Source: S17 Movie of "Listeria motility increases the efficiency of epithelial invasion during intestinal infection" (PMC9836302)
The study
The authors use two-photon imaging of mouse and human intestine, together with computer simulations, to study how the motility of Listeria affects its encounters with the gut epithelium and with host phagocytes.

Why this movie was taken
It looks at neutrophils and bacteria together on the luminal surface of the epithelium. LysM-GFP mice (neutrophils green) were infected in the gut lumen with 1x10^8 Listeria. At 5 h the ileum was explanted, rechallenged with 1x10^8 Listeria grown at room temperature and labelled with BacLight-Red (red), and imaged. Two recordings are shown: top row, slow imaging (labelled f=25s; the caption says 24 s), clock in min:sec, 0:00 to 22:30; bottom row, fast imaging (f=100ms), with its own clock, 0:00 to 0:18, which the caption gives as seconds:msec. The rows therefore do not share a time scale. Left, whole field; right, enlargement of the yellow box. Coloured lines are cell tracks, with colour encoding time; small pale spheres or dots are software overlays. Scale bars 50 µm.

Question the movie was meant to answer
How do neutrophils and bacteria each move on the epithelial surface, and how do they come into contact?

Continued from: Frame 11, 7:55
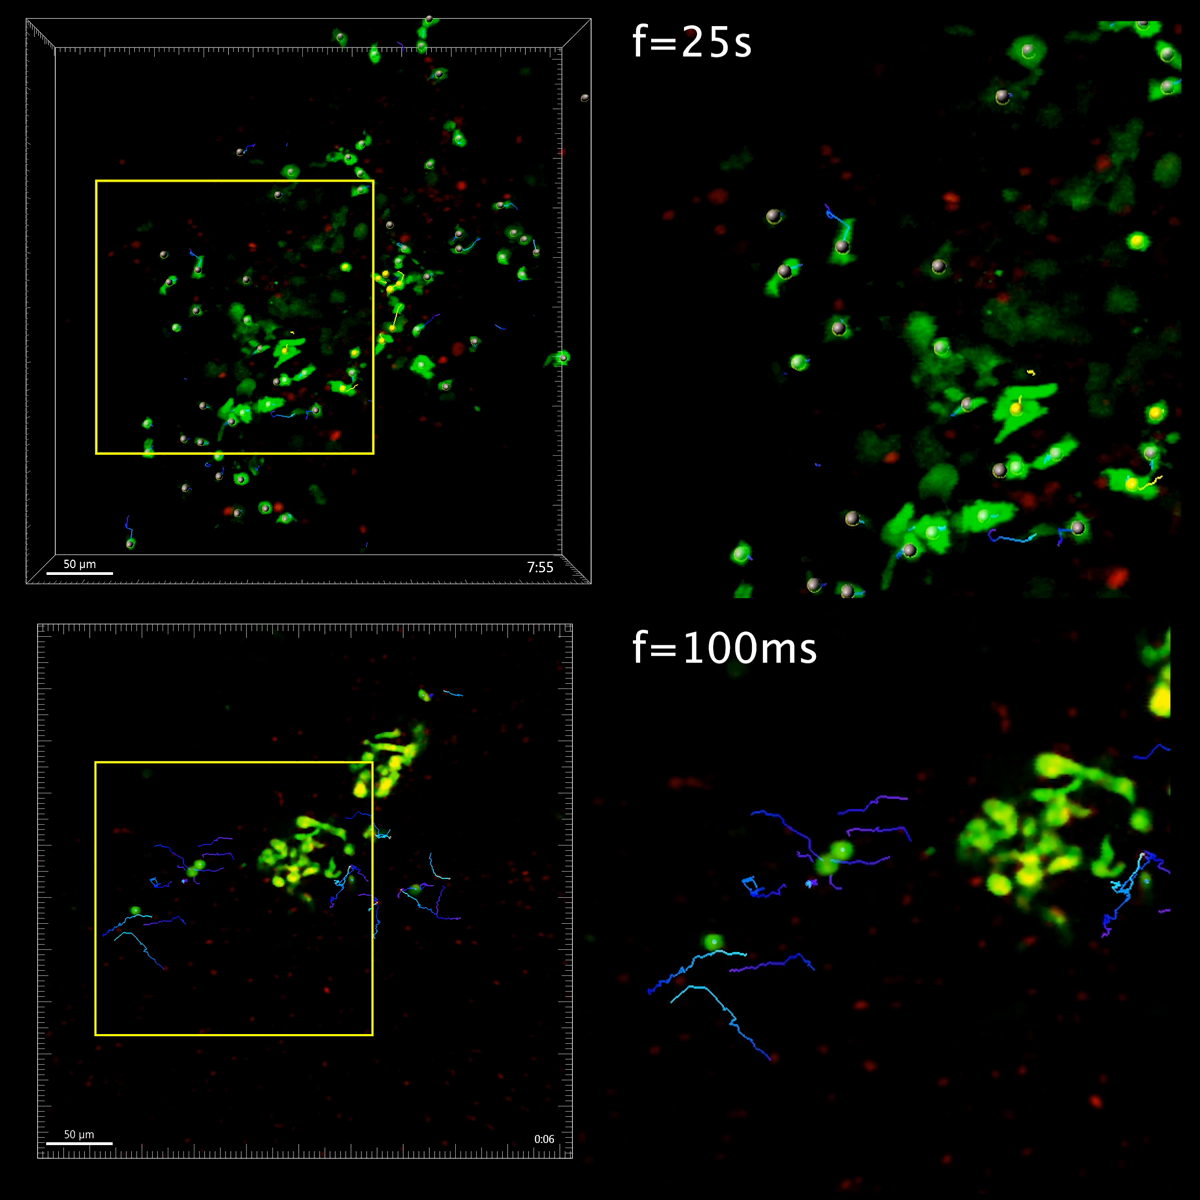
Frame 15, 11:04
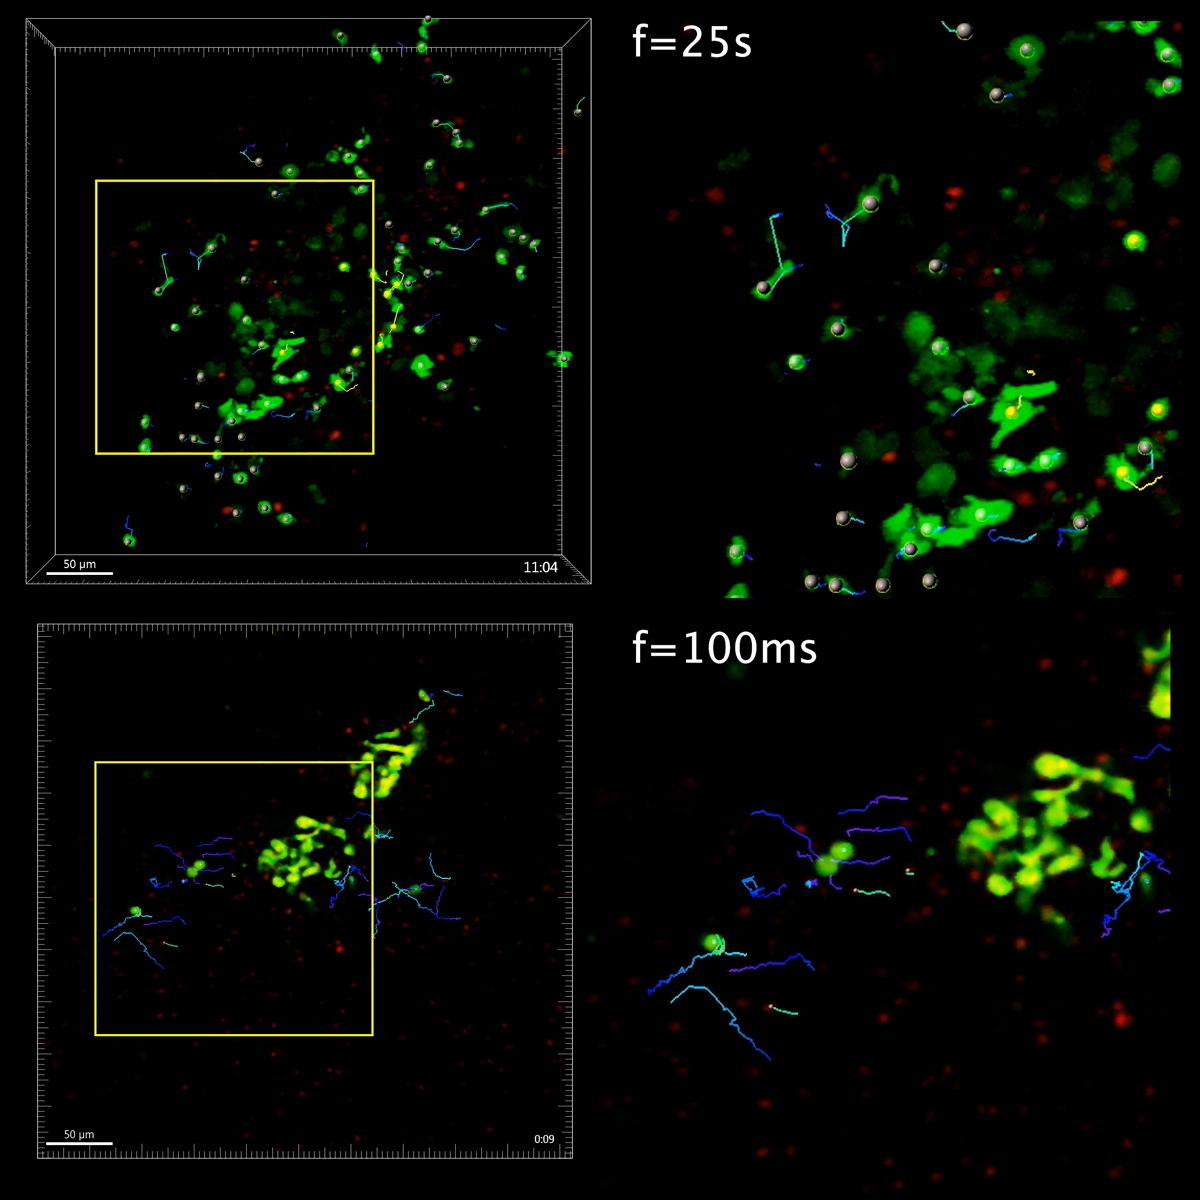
Neutrophils are taking new directions by sending out a front and then pulling the body after it. In the slow recording, the neutrophil that had become elongated extends a dim process away from its earlier heading by 9:30. Its tracked body moves roughly 13 µm into that process only between 10:17 and 11:04, about 16 µm/min. This probably reflects actin-driven protrusion, then adhesion and rear contraction. Its neighbour crawls and stretches, leaving a narrow tail. The long straight track from a nearby faint cell into this neighbour is probably a linking error, since no cell is seen making the crossing. The broad sheet-like neutrophil and most of the crowd stay anchored.

In the fast recording, newly tracked Listeria cover about 10-13 µm below the neutrophil pair and farther out. A compact, looping path now overlies the isolated neutrophil, the first hint of prolonged bacterial contact there, but depth is uncertain and engulfment is not shown.

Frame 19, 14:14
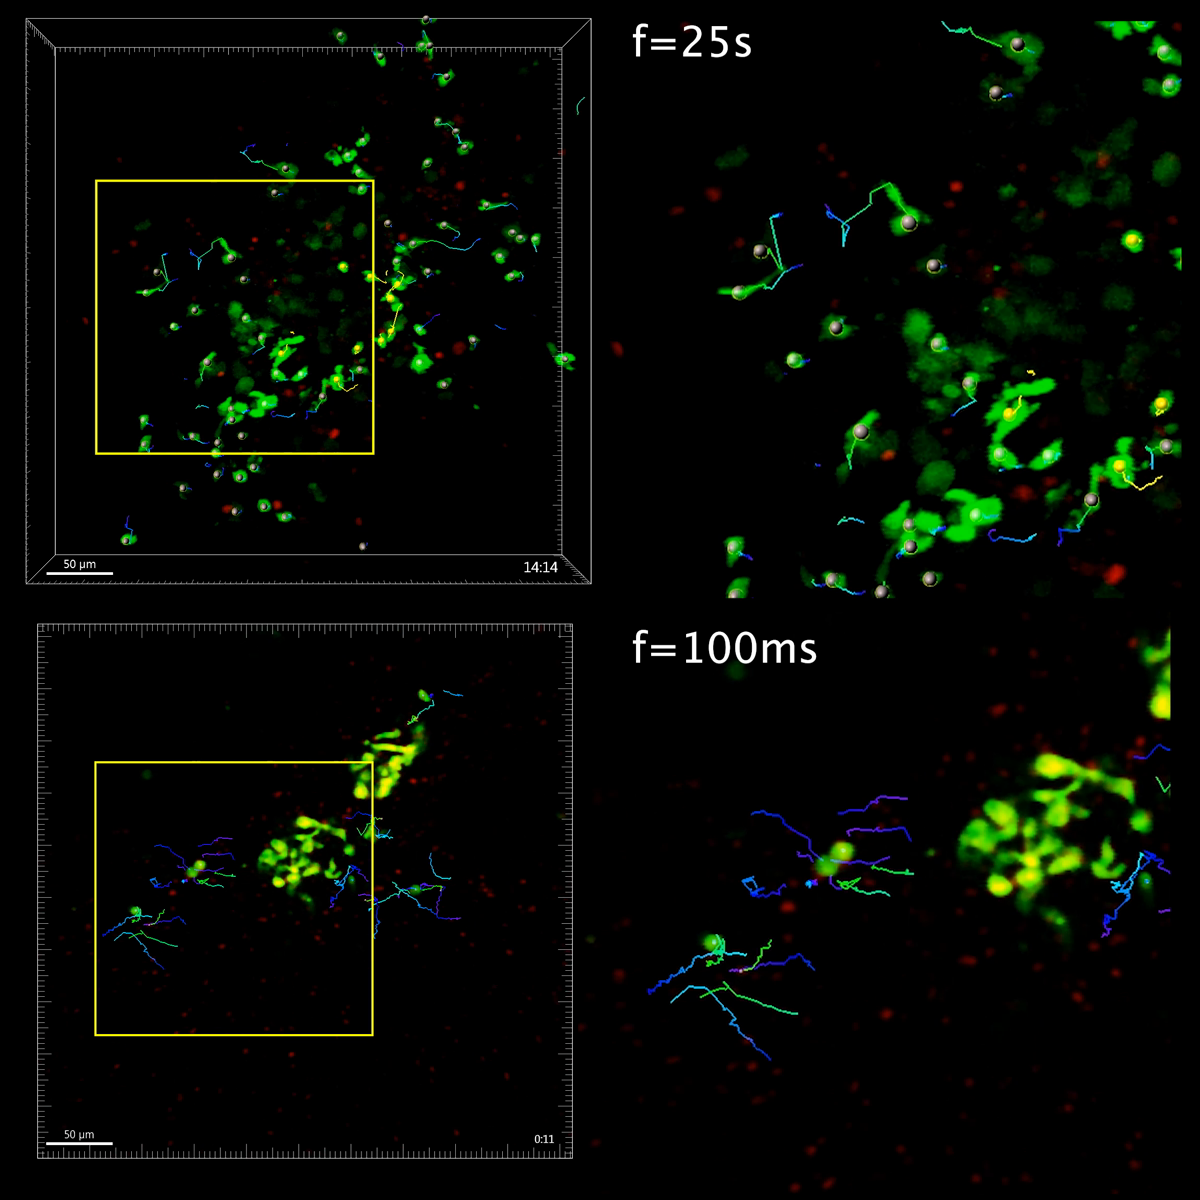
Neutrophils steer with the front of the cell, and the body follows it even around a sharp bend. In the slow recording, the upper-left crawler first curls its leading process into a hook. Its body then rounds that hook, covering about 25 µm between 11:52 and 14:14, roughly 10 µm/min, probably by actin-driven protrusion and rear contraction. A dim neutrophil brightens, gains a tail and moves about 11 µm alongside the broad LysM-GFP cell that has held the BacLight-Red spot since the start. The spot stays behind; if it is already inside that cell, the newcomer has nothing to take up.

The crowd rearranges its contacts. The broad sheet-like neutrophil sends a process down to one cell of the pair below it, just as that pair, joined since the recording began, draws narrowly apart, leaving an open arc. The broad mass at the crowd's lower edge partly separates, and the crawler beside the crowd stretches a process to the next neutrophil. Whether they signal to each other is unknown.

In the fast recording, over 2 s, one bacterium swims about 25 µm below the isolated neutrophil. The looping bacterium beside that cell continues its path and is last marked near 0:11. It has stayed within about 10 µm of the neutrophil for some 3 s while others swim tens of micrometres, the longest close approach so far, still without proven capture. Because finished tracks stay displayed, the mark beside the pair does not prove that a bacterium remains there.

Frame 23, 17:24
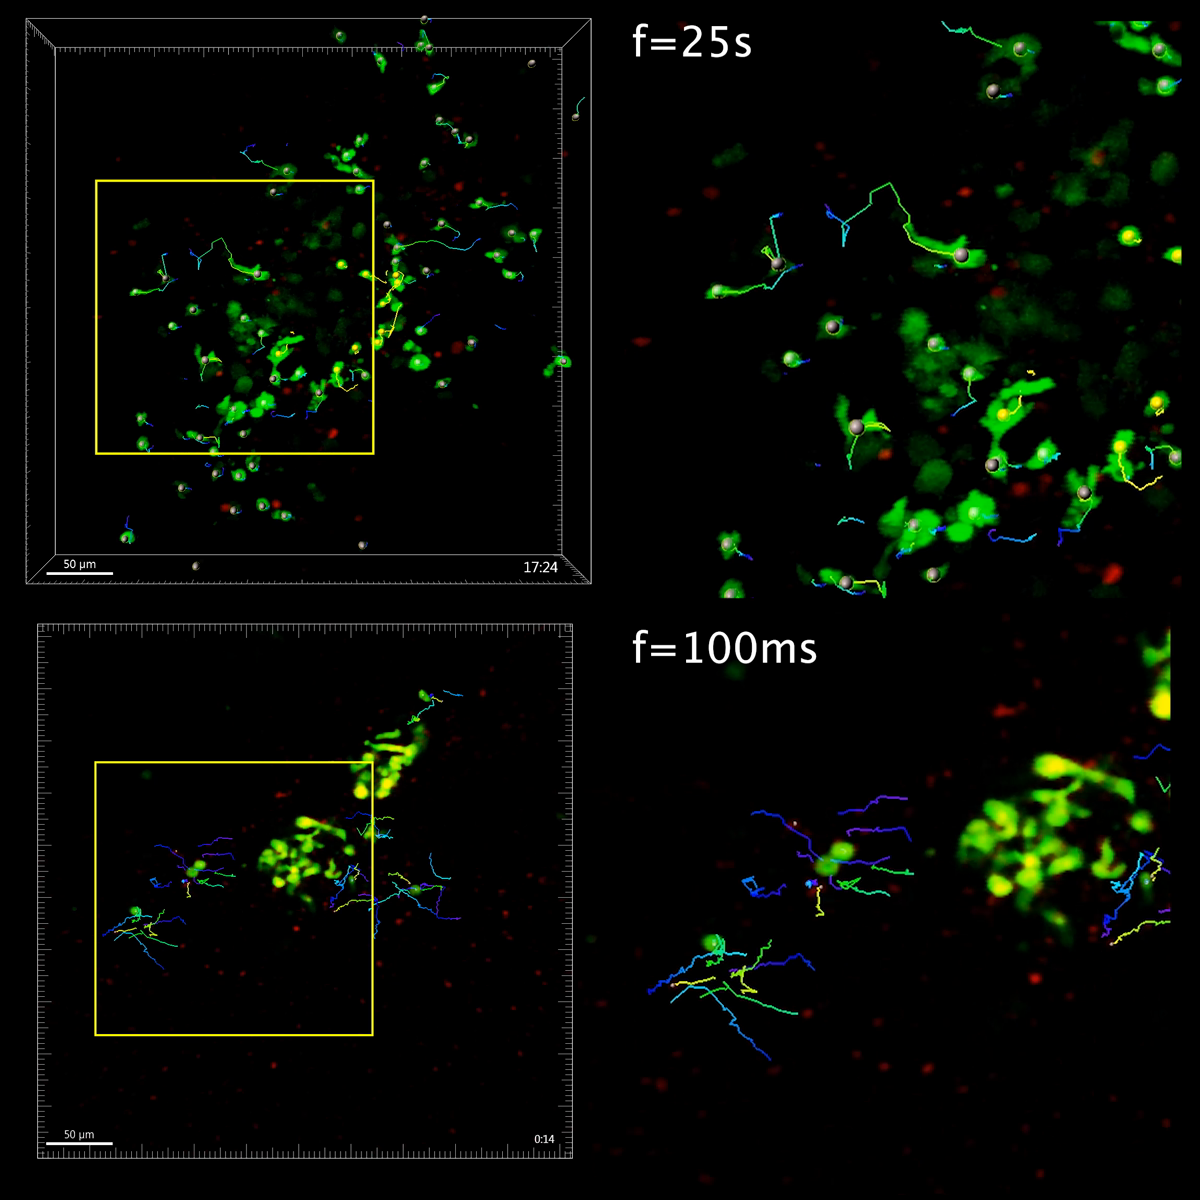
A neutrophil can come back over a bacterial signal and still not pick it up. In the slow recording, the cell that had just passed the BacLight-Red spot bends about 8 µm over it, forming an arc around the spot and the dim LysM-GFP body beside it. By 16:37 its front reaches the spot; between 16:37 and 17:24 it retreats by the same distance, leaving the spot in place. The spot may lie at another depth, inside the dim cell, or be debris.

The upper-left crawler turns again. It rounds up by 15:02, spreads a broad, pointed front by 15:49, then commits to one side and stretches into a long cell with a trailing tail, advancing about 25 µm in all (8 µm/min), probably as one actin-rich front outcompetes the others. Its neighbour moves about 7 µm, then stops. Within the crowd, the link between the sheet-like cell and the one below it holds, and the gap within the former pair has begun to close by 17:24, so these cells lose and regain contact over minutes.

In the fast recording, Listeria add short, folded paths beside the isolated neutrophil and the large cluster. One bacterium swims about 10 µm toward the neutrophil pair, and its path ends beside the old stationary mark there. This is an approach, but an arrest cannot be told from loss of tracking, and no capture is evident.

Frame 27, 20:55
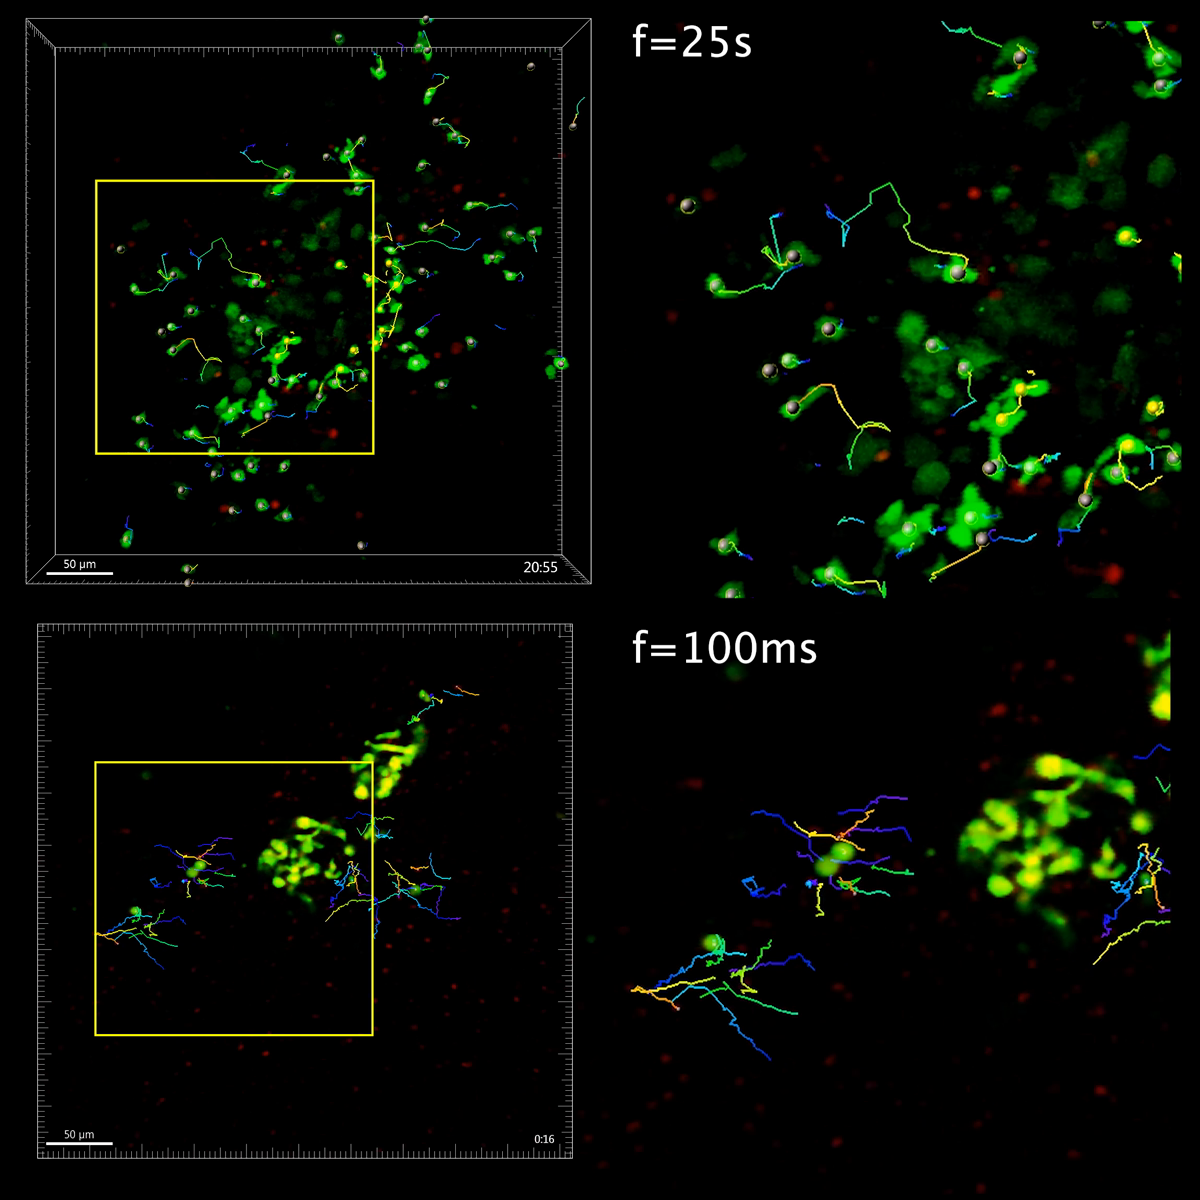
The neutrophil that had returned over the BacLight-Red spot now abandons it, while another in the crowd reaches a different red patch. In the slow recording, the first cell's body follows its existing leading process, stretches into a narrow cell by 18:59, then bends around a hook by 20:08. It covers about 30 µm in 3.5 min, roughly 9 µm/min. The spot stays behind, overlapping the dim LysM-GFP body. That body may already contain it, though overlap in depth or autofluorescence remains possible.

In the crowd, one cell of the former pair, which has touched its neighbour again, swings round and puts out a new process. By 20:55 its tip just overlaps a BacLight-Red patch that has lain beside the cell since early in the recording. This is the clearest new contact so far, but depth is uncertain.

The upper-left crawler stops beside a faint group of red signals. It draws in its tail by 20:08 and becomes compact while shifting only about 7 µm, probably by rear contraction without a new dominant front. Another neutrophil in the crowd moves several micrometres toward its neighbours, then back. The abrupt straight track below the crowd is probably a linking error.

In the fast recording, over about 2 s, a bacterium swims nearly 30 µm past the neutrophil pair without stopping, while another, farther out, sharply reverses. Fast swimming brings Listeria close to neutrophils repeatedly, but these approaches still show no capture.

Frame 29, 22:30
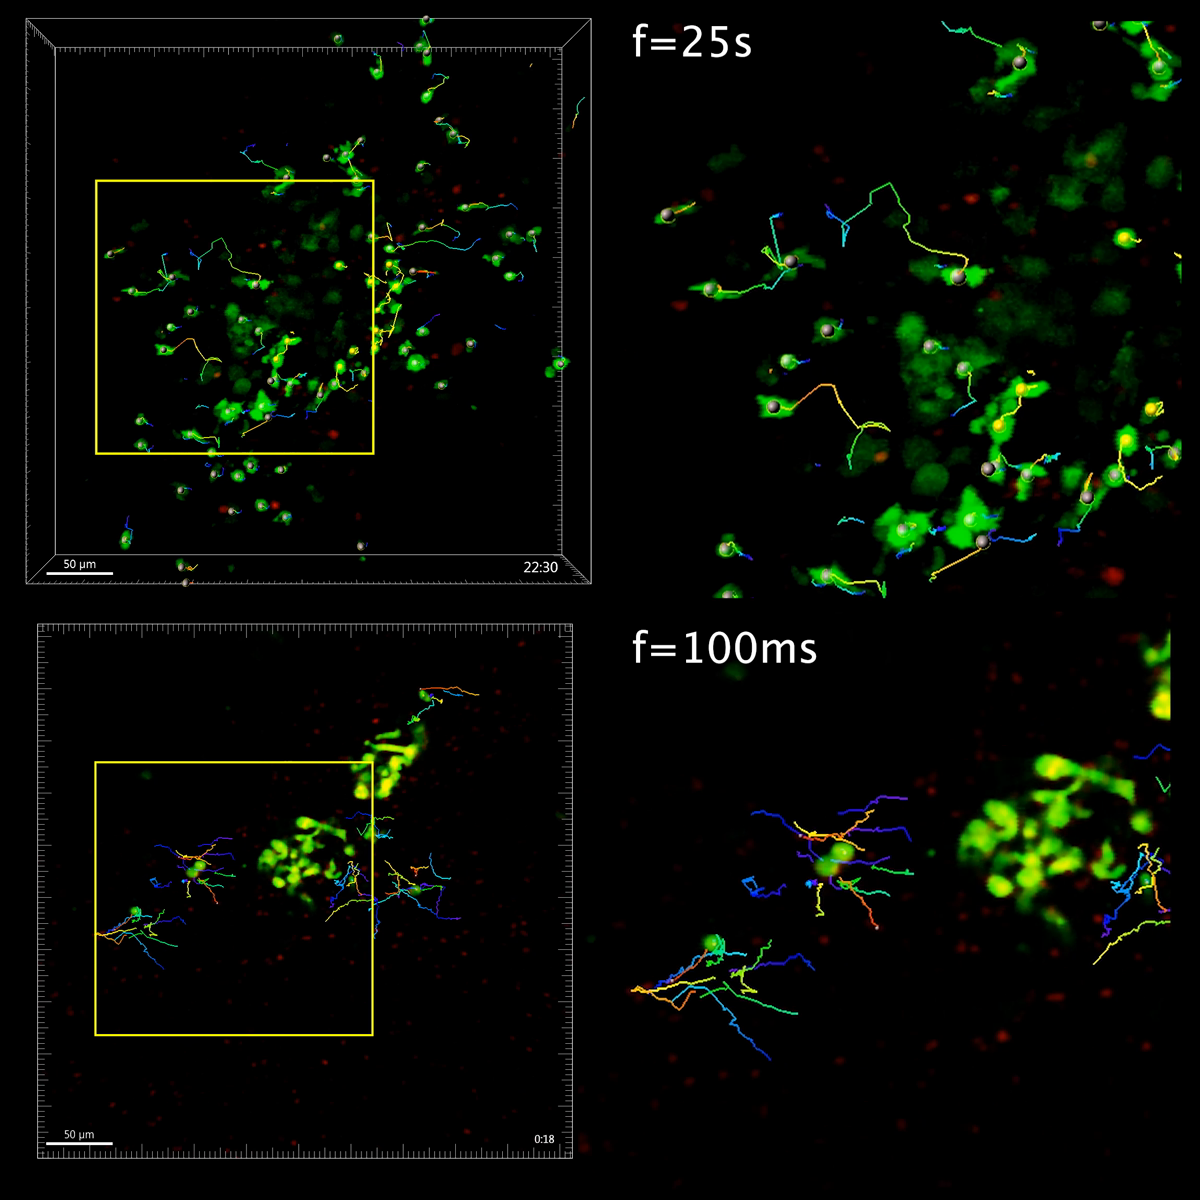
As the recordings end, a neutrophil is working over a bacterial patch. In the slow recording, the crowd neutrophil whose process had just reached the BacLight-Red patch shifts about 4 µm toward it and extends the process to roughly 10 µm, across the patch and beyond. GFP covers more than half of the visible red by 21:42, and the red area halves by 22:30 without the patch moving. This could be engulfment beginning, but the process may simply lie over the patch and hide it, so capture is not proven.

Other neutrophils still switch between moving and pausing. The one that left the other red spot advances only about 7 µm. Its narrow body gathers into a compact, then broader cell, probably as its rear contracts and its single front breaks up. That spot remains with the dim LysM-GFP body. The upper-left crawler stays put but sends out new protrusions. Farther out, a nearly invisible tracked cell becomes a clear, elongated neutrophil, moving about 8 µm after 21:42; it probably rose into the imaged volume.

In the fast recording, over little more than 1 s, one bacterium swims some 20 µm away from the neutrophil pair, while another runs along the pair's edge without stopping. A third extends its path nearly 30 µm, reaching and passing over a small LysM-GFP cell beside the upper cluster; the movie ends there, so attachment cannot be judged. Together the recordings support encounters driven mainly by bacterial swimming, with slower neutrophil crawling and reaching adding local search.

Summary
On the inflamed ileal surface, Listeria search by swimming while recruited neutrophils search slowly or stay anchored. In the fast recording (0:00-0:18, read as seconds), tracked bacteria cover 10-35 µm in about 2 s, mostly 5-15 µm/s and briefly 20 µm/s or more, along bending and reversing paths, as expected of flagellar swimming; some barely move. The neutrophil clusters keep their places throughout.

In the slow recording, most LysM-GFP cells shift only a few micrometres over 22:30 but keep remodelling their edges, probably by actin turnover. A minority crawl from the start. By 7:55 one dim neutrophil brightens, elongates and sets off; between 11:52 and 17:24 it follows its leading front around sharp bends at about 8-10 µm/min, then becomes compact and nearly stops. Another passes a BacLight-Red spot by 14:14, returns over it, and leaves between 17:24 and 20:55. From 20:55 a crowd neutrophil extends a process across a second red patch. Red signal around the neutrophils halves in the first 48 s, through departure, bleaching or clearance. Neutrophils thus switch between probing and crawling; no uptake is proven.

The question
The movie answers this partly. The two motions are clear: bacteria swim micrometres per second (fast clock 0:02 onward; paths at 0:06, 0:14 and 0:18), while neutrophils crawl up to about 10-16 µm/min or stay anchored (slow clock 7:55, 11:04, 17:24, 20:55). Bacteria therefore probably make most of the approaches. Some skim past a neutrophil and continue (0:06, 0:16); others have paths that end or begin at a cell's edge (0:01-0:02, 0:14). Neutrophils also reach bacterial signals themselves, by crawling (14:14-17:24) or by extending a process (20:55-22:30). How contact becomes capture is not answered: depth is uncertain, red overlap in the fast recording's clusters may be bleed-through, a path that ends may only be lost to tracking, and the fast recording is short. Displayed bacterial tracks lie mostly near neutrophils, so they cannot give an unbiased encounter rate.

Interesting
1. One bacterium loops within about 10 µm of the isolated neutrophil for some 3 s (fast clock 0:08-0:11), and another lingers beside the pair until about 0:05, while others swim past. Hydrodynamic trapping, sticky mucus, adhesion or attraction could prolong contact. Confidence is low, because tracking favours these sites. Test: track all bacteria in 3D, compare turning near neutrophils and near inert beads, and include flagella-deficient and chemotaxis-deficient mutants.

2. Two neutrophils meet red signals with different outcomes. One returns over a spot that has sat with a broad LysM-GFP cell since 0:00, then leaves it (14:14-20:55); it may have been rejected, out of reach, or already inside that cell. The other covers more than half of a free-lying patch with a new process, and the visible red halves (20:55-22:30), by engulfment or simply by masking. The movements are certain, their meaning is not. Test: image finer depth slices for longer, with an outside-only bacterial stain or a phagosome-acidification reporter.

3. Neutrophils alternate between anchored probing and crawling, and the longest crawls occur outside the dense crowd. Crowding, adhesion or local chemoattractant might hold cells in place. Confidence is high for switching and moderate for location, since cells also change depth. Test: relate speed to local density, then block integrins or LTB4 and formyl-peptide receptors.

